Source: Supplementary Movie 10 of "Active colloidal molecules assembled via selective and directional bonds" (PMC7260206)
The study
The authors mix micrometre-sized particles, and in some experiments living cells, in a thin chamber and apply an alternating (AC) electric field, to study how the objects interact and move.

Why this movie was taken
It is part of the tests with living cells. E. coli (rod-shaped, several hundred nanometres in radius and a few micrometres long; strain not given) were washed into deionised water and mixed with dielectric polymer spheres 4 µm in diameter. The chamber, about 50 µm high, lies between two conductive ITO-coated glasses; the field is perpendicular to the glass, so along the viewing direction. Images are from an inverted optical microscope, greyscale, with no fluorescent marker. Title cards separate the parts: one gives 300 Hz, and the caption also lists 1,000 Hz. A 'Field On' label is printed in some frames. Captured and played at 24 fps; no clock is seen in the frames supplied. The 4 µm spheres give the scale. Small black specks are not identified.

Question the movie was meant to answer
How do the bacteria and spheres behave in the AC field, and does this depend on its frequency?

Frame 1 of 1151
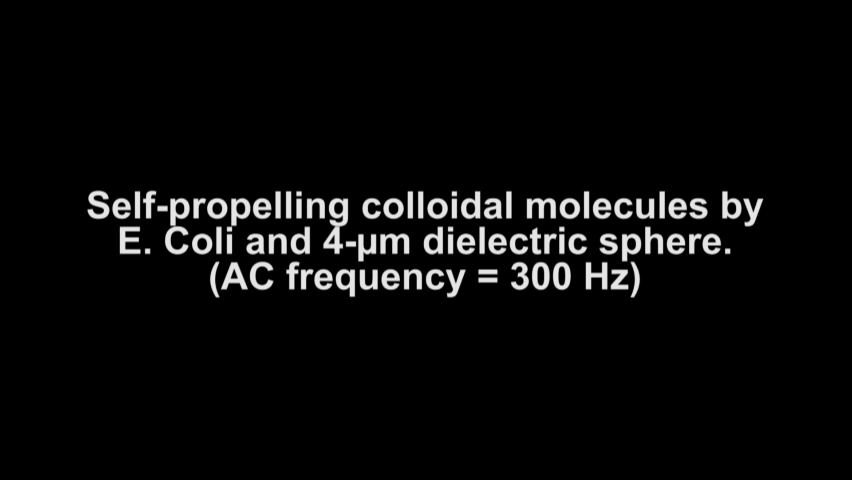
The system pairs living E. coli with inert 4 µm polymer spheres, and the question is whether an AC field makes them join and move. Each bacterium is a rod with a conductive cytoplasm inside a thin, insulating inner membrane. Outside that lie a wall and an outer membrane whose phosphate and carboxyl groups carry negative charge and hold a cloud of counterions. At hundreds of hertz, the membrane is known to keep most current out of the cell, so the field should act mainly on this ion cloud and on charge at the electrodes. In similar chambers, the resulting fluid flows pull or push neighbours along the glass, and an unequal pair can be driven along because its two flows do not balance.

E. coli can also swim with flagella powered by the proton motive force. Washing into deionised water removes nutrients and salts and imposes an osmotic downshift, so the cells' motility here is uncertain; field-driven motion must be told apart from swimming and Brownian drift.

No cell or sphere is visible yet: the card only announces the 300 Hz test. Its phrase "self-propelling colloidal molecules" is the authors' claim, still to be checked against the behaviour before and during the field.

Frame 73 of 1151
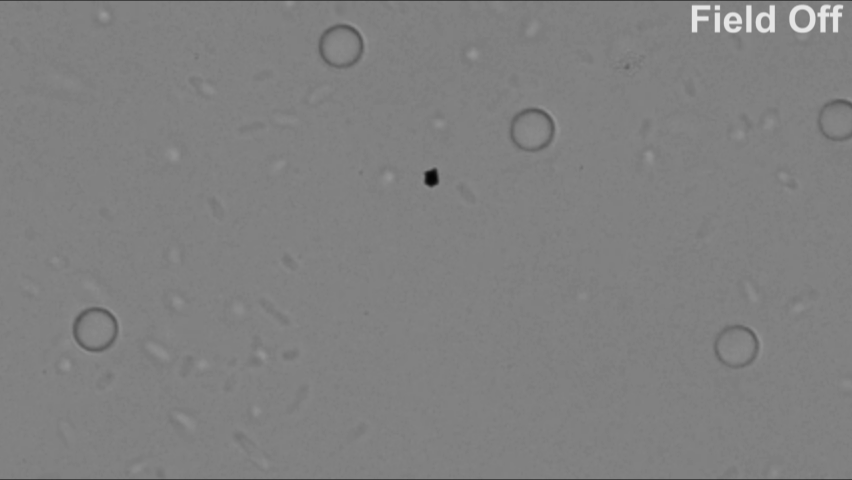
With the field off, the bacteria and spheres are mixed but not joined: none of the five spheres carries a clear E. coli partner, and the cells lie at many angles with no common alignment. This is the baseline for any field-driven pairing. Both surfaces are probably negatively charged, and in deionised water their ion clouds extend far, so repulsion would help keep them apart; low density alone could also explain it.

The cells still have rod outlines, roughly 1.5–4 µm long against the spheres, so the wall has held its shape through the osmotic downshift, though this does not prove they are alive. Their contrast is faint because they bend light only slightly more than water. Some appear dark and others bright, so they probably float at different heights, with the rounder spots perhaps tilted cells. The spheres share similar sharp focus, as expected if they have settled near the glass. One still cannot tell whether any cell swims.

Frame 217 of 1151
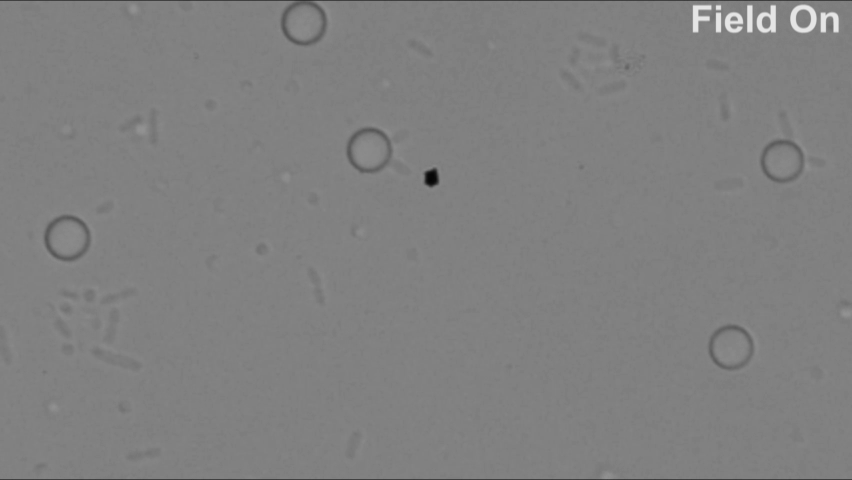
Once the field comes on, the bacteria gather, and some spheres gain cells and travel. The middle sphere gives the clearest test: within about half a second it holds one cell above and one below and moves at about 4 µm/s; as both cells slide round to the same side, it speeds up to about 7 µm/s with the cells trailing. In three seconds it covers about 15 µm. A second sphere, also with cells behind it, moves more slowly. A sphere with no cell nearby shifts only about 1 µm, so a uniform drift is unlikely. Two others reach about 3 µm/s without an attached partner, so cells cannot be credited with all the motion.

Within about 0.2 s of switch-on most cells share similar dark contrast, suggesting the field has drawn them to one height near a glass. Some still lie flat, while round spots may be cells standing along the field. They form two loose groups with gaps, and one group travels as a unit. Field-driven flows probably draw neighbours in, while induced-dipole repulsion keeps them apart. Unequal flows around cell and sphere could drive the unit; the onset with the field favours this over swimming, without excluding flagellar pushing.

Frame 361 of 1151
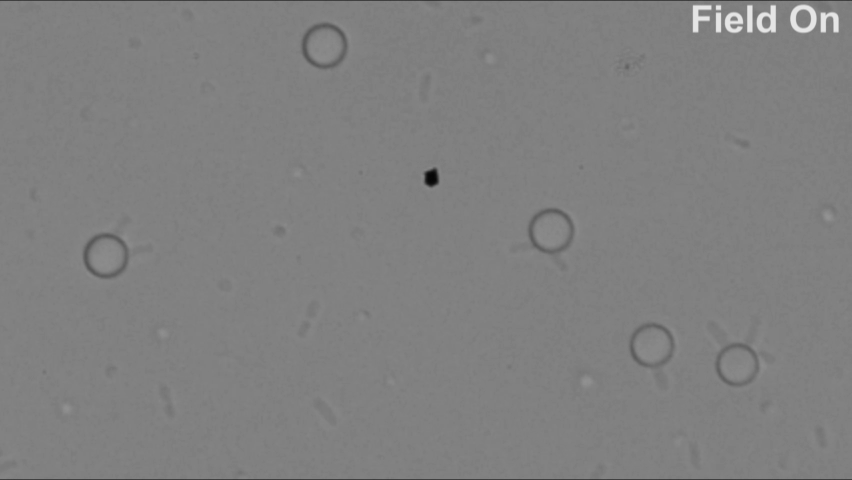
The cell–sphere units now travel with a clear polarity: the sphere leads and the rods trail, each held nearly end-on and pointing outward. The middle sphere has crossed to the left with its two cells, about 25 µm in six seconds. A two-celled unit enters from below, and a three-celled one speeds up from about 1 to 4 µm/s once its rods fan out behind it.

The lower-right sphere shows a before and after: cell-free, it creeps at about 1–2 µm/s, then captures a cell below it and moves at about 5 µm/s with that cell trailing. The three-celled unit passes only about 8 µm away at that moment, so repulsion between spheres may add to the jump. The cell-free upper sphere stays at about 2 µm/s. Together this strengthens the case that cells make the propulsion one-sided.

Flow toward the sphere probably draws the rods in and orients them, while dipole repulsion splays them; in a companion test without cells at 600 Hz, small tracers collect round such spheres near the glass, as an inward flow would predict. Different headings exclude a shared current. A lone rod shifts only about 3 µm, arguing against vigorous swimming, though not for every cell. Both large cell groups leave the field, so their stability is unknown.

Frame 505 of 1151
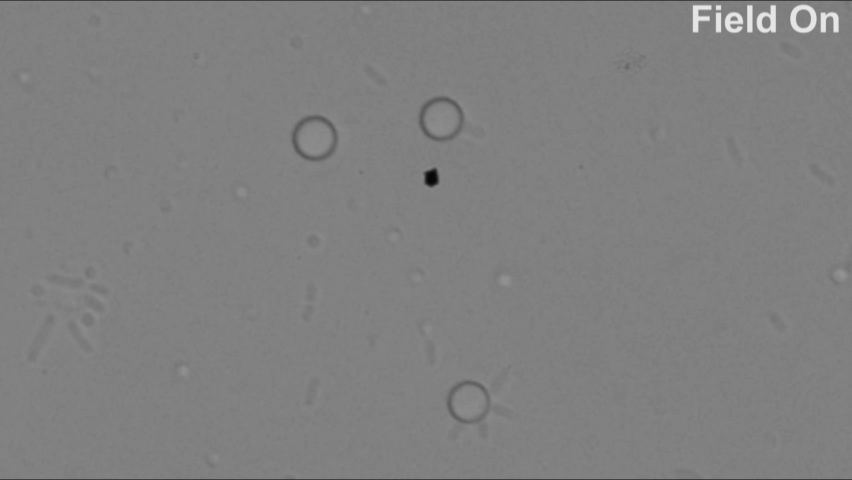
The cells steer their spheres as well as making the motion one-sided. The four-celled unit shows this best: with three rods above and to the right of the sphere, it heads down-left; it then dips partly out of view and returns with four cells, two below and two on the right, heading up-left. The capture of the fourth cell is hidden, but the heading has swung with the cells, as expected if each rod upsets the flow on its own side.

The number of cells changes speed little. Units with one to four cells all travel at roughly 4–6 µm/s, so asymmetry may matter more than added cells, which argues against pooled flagellar thrust. Nearby lone rods only turn and drift by under 1 µm/s net.

The upper sphere, still with no cell beside it or visible over it, reaches about 2.5 µm/s before nearly stopping, so an attached cell is not essential for some movement; a partner hidden beneath it remains possible.

A sphere-free group of about ten cells moves at about 3–4 µm/s, keeping its gaps and layout over the last second, consistent with attraction balanced by dipole repulsion.

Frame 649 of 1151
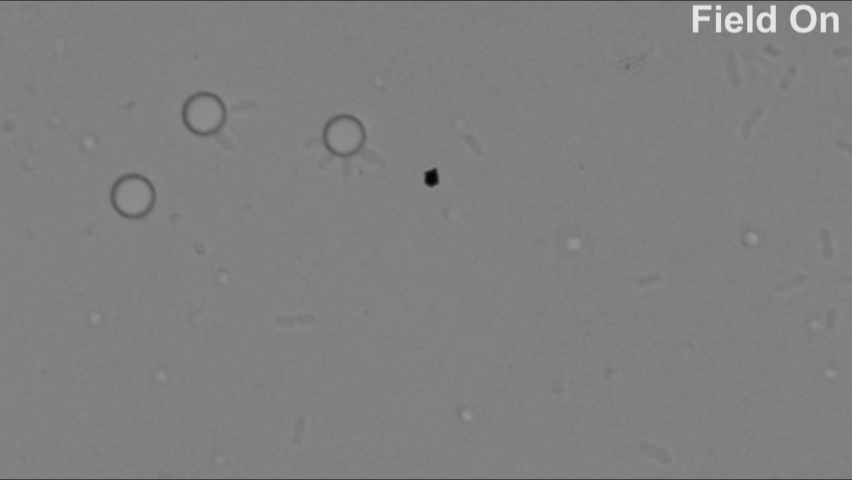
The units now interact with each other as well as with cells. The trailing sphere starts with one cell, gains a lone rod ahead of it about two seconds in, and turns the captured rod to point outward. With cells above and to the right, it heads down-left; once they lie to the right and below, it turns up-left. The four-celled unit keeps all its rods at 3.5–6.5 µm/s, curving upward as they come to lie symmetrically behind it.

Sphere centres approach to about 8 µm but never touch, probably because parallel induced dipoles repel. The leading sphere, still without a visible cell, speeds up from about 2 to 5 µm/s as the trailing unit follows within about 10 µm and the four-celled unit closes in behind that one. Pushing along this chain would explain its motion at least as well as a hidden partner. Repulsion may also help the units turn.

A two-segment rod, perhaps a dividing cell or two cells end to end, slowly rotates but escapes capture when a unit passes about 6 µm away, suggesting that attraction has short reach.

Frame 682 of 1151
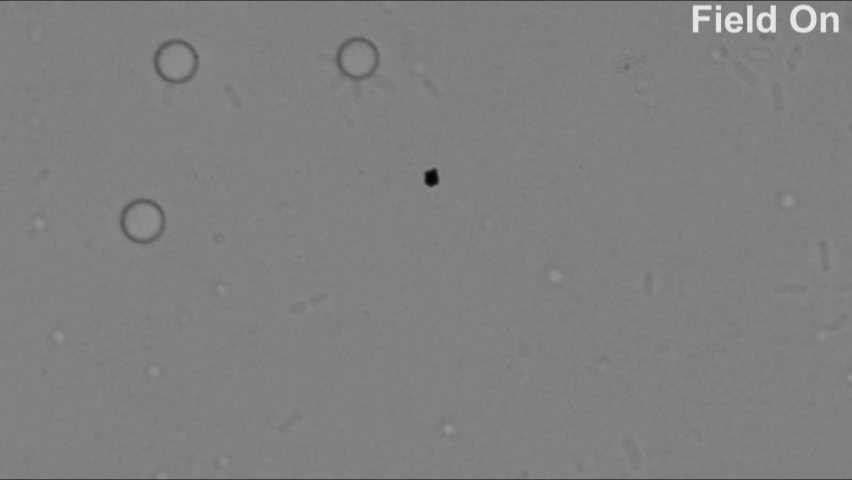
The attachment now proves reversible: the two-celled unit loses a partner intact. Its right-hand rod, first pointing outward, draws away, turns off its radial line and is left about 6 µm from the sphere's centre, beside the path. This favours a balance of flow attraction and repulsion over permanent adhesion, though active swimming could also free the cell. The remaining rod swings behind the sphere, whose heading turns from up-left to nearly straight up while it slows from roughly 5 to 3 µm/s, so one cell still suffices to set direction.

The four-celled unit keeps all its rods at about 5 µm/s. A free rod beside it travels up-left at about 4–5 µm/s with a paler spot staying just ahead of it; a propelled pair of cells, entrainment or swimming are all possible, which weakens the earlier claim that free rods barely move.

The cell-free sphere, which had been heading down-left, bends to down-right, away from the departing unit, and slows from about 2.5 to 1.5 µm/s as their separation grows. That fits neighbour repulsion.

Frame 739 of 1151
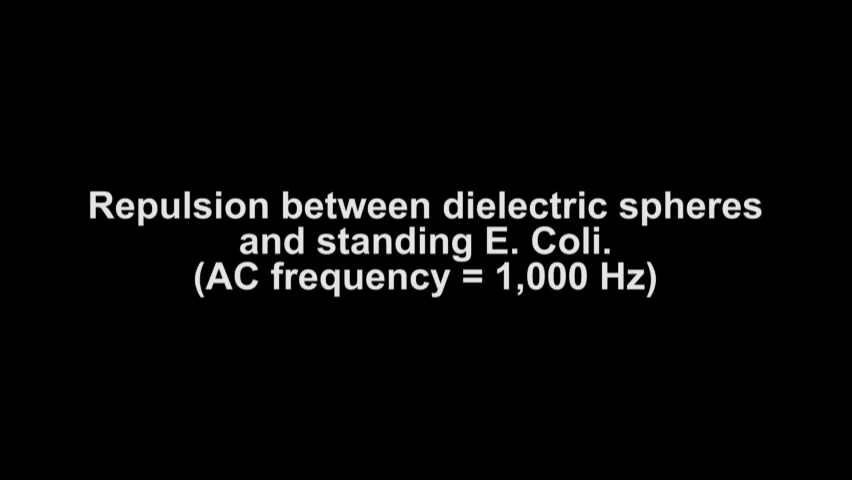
The test now moves to 1,000 Hz, where the authors claim that the bacteria stand upright and the spheres repel them. The card shows no cell or sphere, so this is still to be checked. In the last second or two at 300 Hz both celled units leave the view, and the cell-free sphere, with no other sphere within about 20 µm, slows to below 1 µm/s, which favours neighbour pushing over a hidden partner. The field was still on, so whether the units fall apart without it remains unknown.

A standing rod has its long axis along the field, so it should appear as a round spot. AC fields are known to turn elongated cells until one main axis lies along the field (PMC6001685). At 300 Hz, captured rods lay flat and radial, probably steered by flow toward the sphere; but many free rods, including the one just shed, also lay flat, so something besides the spheres must oppose standing, perhaps flow driven along the glass. Electrode-driven flow generally weakens as frequency rises, because ions have less time to build up each half-cycle. Dipole torque and side-by-side repulsion could then dominate.

The membrane probably still blocks most current at 1,000 Hz, so the cytoplasm need not be involved. Flat rods still gathering around spheres would count against the claim.

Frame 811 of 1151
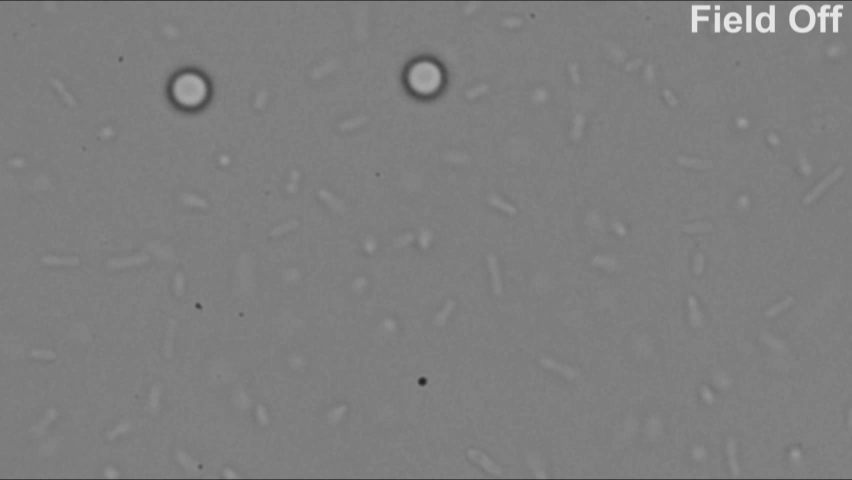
Before the 1,000 Hz field comes on, the bacteria again lie in disorder. Most show rod outlines about 2–4.5 µm long, pointing in many directions, as expected when thermal motion sets their orientation. Neither sphere has a ring of radial rods; the cell nearest the left sphere lies about 6 µm from its centre. Because this appears to be a different view, it does not show that the 300 Hz units fell apart when their field was removed.

Many cells are pale and unequally blurred, so they are probably spread over different heights. The spheres probably rest near the lower glass: their greater size makes them settle much faster than thin cells of similarly small excess density, which thermal motion keeps spread out for longer.

Some cells already look like round spots without a field, probably because they are tilted or out of focus. A round spot alone therefore cannot prove standing: the test is whether most flat rods turn into spots once the field starts. This single view cannot reveal swimming.

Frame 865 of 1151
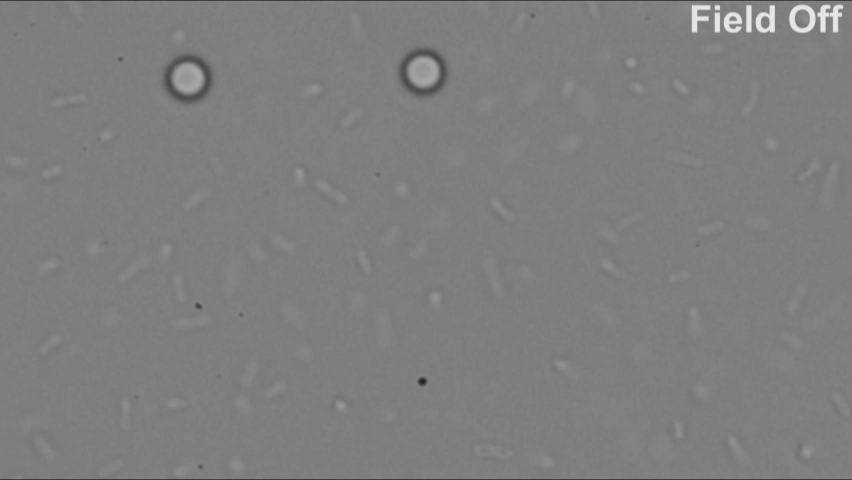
Without the field, the bacteria behave as passive Brownian rods. Over about two seconds, the cells that can be followed turn and jitter within a micrometre or two, and none makes a sustained run. E. coli swimming at a typical 10–20 µm/s would have covered some 20–45 µm. Washing into deionised water has probably left most cells immotile, though brief runs or untracked cells could be missed. If the 300 Hz cells were in the same state, flagellar pushing becomes a weaker explanation for their travelling units.

One rod about 3 µm long shrinks to a compact bright spot and is a rod again within a second, staying almost in place. It probably tips up and falls back as water molecules jostle it, so a standing posture does not last without the field. Lasting upright spots would therefore be the sign of electrical alignment.

The two spheres wander by about 0.5 and 1.2 µm and gain no attached cells; the larger shift could include slight drift.

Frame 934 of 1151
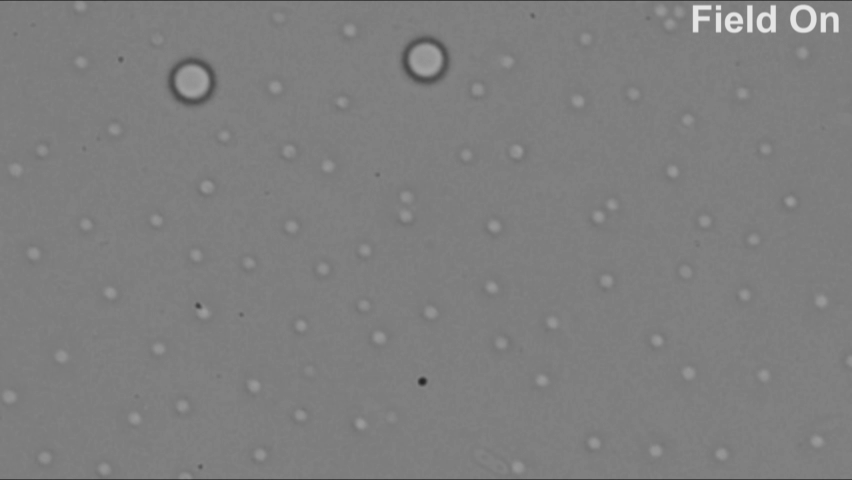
The 1,000 Hz field stands the bacteria upright: within about 0.2 s of switch-on nearly every flat rod becomes a round spot, and the spots persist for some two seconds. Lasting, near-simultaneous conversion is what brief Brownian tipping could not give. Each elongated cell probably polarises most strongly along its length, largely through its counterion cloud, so electrical torque turns that axis into the field. This requires no live response. Cells formerly blurred unequally now share similar focus, so the field has probably also gathered them at one height.

Most cells keep well apart, as side-by-side dipoles should. Two nevertheless close from about 4.5 to 2 µm, perhaps through attraction between slightly different heights. One pale rod stays flat while slowly turning; a damaged, weakly polarising cell is possible.

Neither sphere captures a cell. The best test is a pale cell already about 4 µm from the left sphere's centre: it stands up there, stays close for about a second, then draws away to about 5 µm instead of being drawn in. That fits the claimed repulsion, though the retreat is still small and its paleness suggests a different height. Both spheres move only about 0.5–1 µm.

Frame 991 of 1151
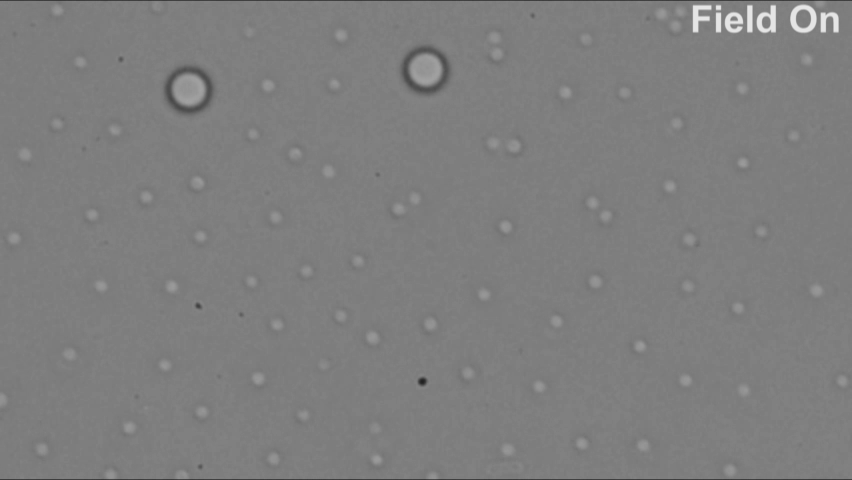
The upright bacteria still mostly repel one another, but some now join as side-by-side pairs, so attraction acts between particular neighbours. Within about 0.8 s, one pair closes from roughly 5 to 2 µm and another from about 4 to 2 µm; both then stay together. Two earlier pairs also hold near 2 µm while turning as units, which Brownian encounters alone would hardly sustain. In several pairs one spot is paler, so the partners may sit at slightly different heights: parallel dipoles repel side by side but attract when sufficiently staggered along the field.

The spheres still recruit no cells, and a retreat is now clear: the pale cell beside the left sphere goes on drawing away, from about 5 to 8 µm from its centre in some two seconds, in the direction opposite to the sphere's own small shift. A shared drift cannot do that, and the distance is large for diffusion, so repulsion is the likelier cause. One cell also retreats from the right sphere, but its pairing may explain that. The nearest cells are now about 7 µm from the sphere centres. With no attached partner, each sphere shifts only about 1 µm, both in the same direction, suggesting slight drift.

The pale rod still lies flat, so its weak response is lasting.

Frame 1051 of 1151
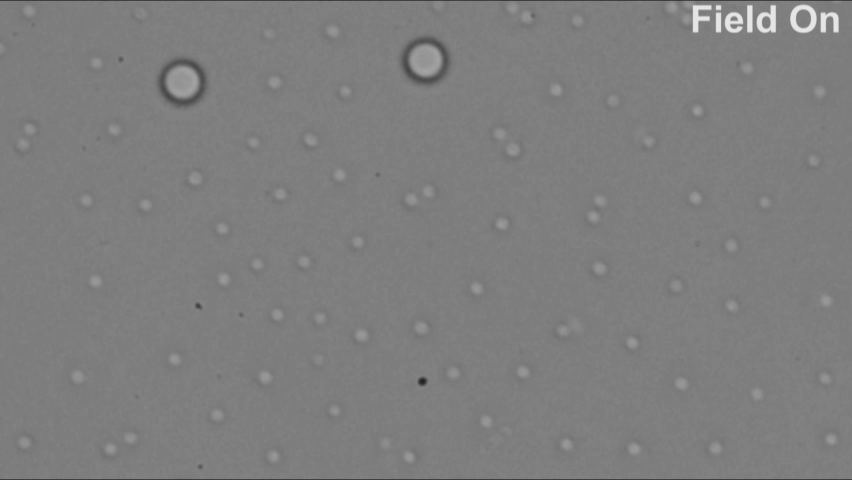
At 1,000 Hz the standing bacteria keep sorting into lone, mutually spaced cells and close side-by-side pairs. The four earlier pairs all survive another 2.5 s near 2 µm apart while turning, and within about a second two more form as cells close from 4–5 µm to about 2 µm. Two other cells now have a paler, blurred neighbour within 1–1.5 µm, which favours attraction between cells staggered in height. One pair drifts some 4 µm while the others move little, so pairing does not reliably produce propulsion.

The evidence that spheres repel cells is now stronger. A pale cell appears at the rim of the right sphere, about 4 µm from its centre, perhaps after sinking or rising past it, and moves out to nearly 6 µm within a second. The cell that left the other sphere stays about 8 µm away. Apart from that one pale cell, none lies within about 7.5 µm of either centre, where chance would put about three per sphere, although lone cells come within 4–5 µm of one another. A sphere's larger induced dipole probably pushes harder. Without partners, both spheres only drift about 1 µm in similar directions.

The pale rod still lies flat as a faint outline and slowly turns, while a standing cell stays close beside it, so it has not simply been slow to rise.

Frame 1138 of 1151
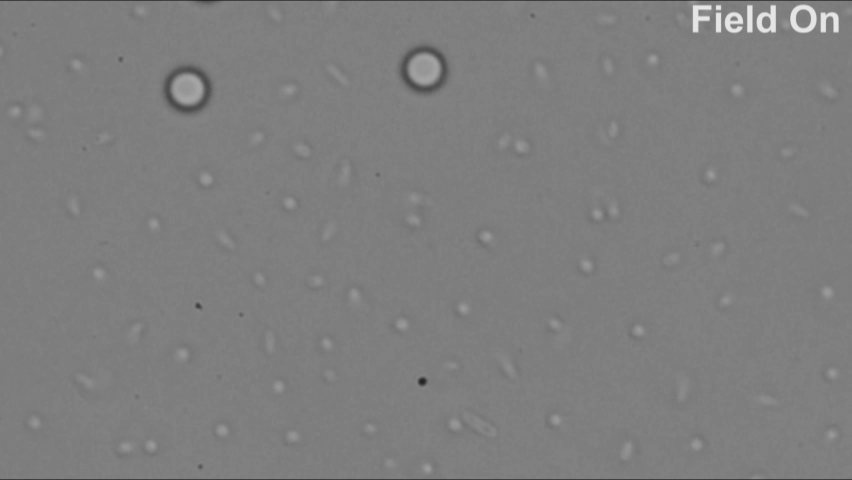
The bacteria lose their upright alignment almost together, most likely because the 1,000 Hz field has been switched off, even though the "Field On" label remains. They stay round spots for about 3 s. Then, within the last 0.6 s, many become rods pointing in different directions and blur unequally. Once electrical torque stops, Brownian rotation should tip each cell its own way, while some chance to stay near vertical. That would explain the mixture of rods and remaining spots, and why no shared direction appears. The fall is slower than the 0.2 s rise, as expected if the field drives cells upright but only thermal motion brings them down. Standing is therefore a reversible, field-held posture that needs no response from the cells.

Several close pairs remain near 2 µm apart, but 0.6 s is too short for diffusion to separate them, so this does not prove adhesion. The spheres likewise keep about 7–8 µm around their centres clear, having recruited no cells.

The pale rod was already lying flat while its neighbours stood and does not change when they fall, supporting a lastingly weak electrical response.

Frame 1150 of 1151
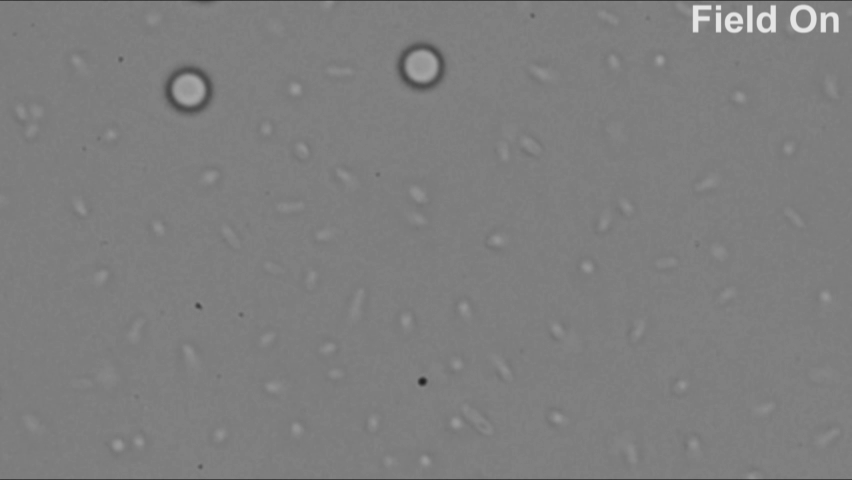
The bacteria finish relaxing into Brownian disorder, which supports the idea that the 1,000 Hz field is off despite the label. One upright cell falls to a flat rod within about a quarter of a second. A tilted cell between the spheres instead becomes a round spot, so cells now tip both ways independently. None makes a sustained run, consistent with immotile cells surviving as passive, polarisable rods.

Close neighbours also lose their shared posture. In two pairs the partners turn to different angles, and their separation grows from about 1.8 to 2.6 µm; another pair stays near 2 µm. This weakens the case for rigid adhesion and favours field-held attraction, though half a second cannot prove full separation.

The spheres shift by 0.5 µm or less, and the zone around them stays clear to about 8 µm, probably because diffusion is too slow to refill it yet. Across the movie, the 300 Hz field built travelling cell–sphere units, whereas at 1,000 Hz cells stood and spheres recruited none.

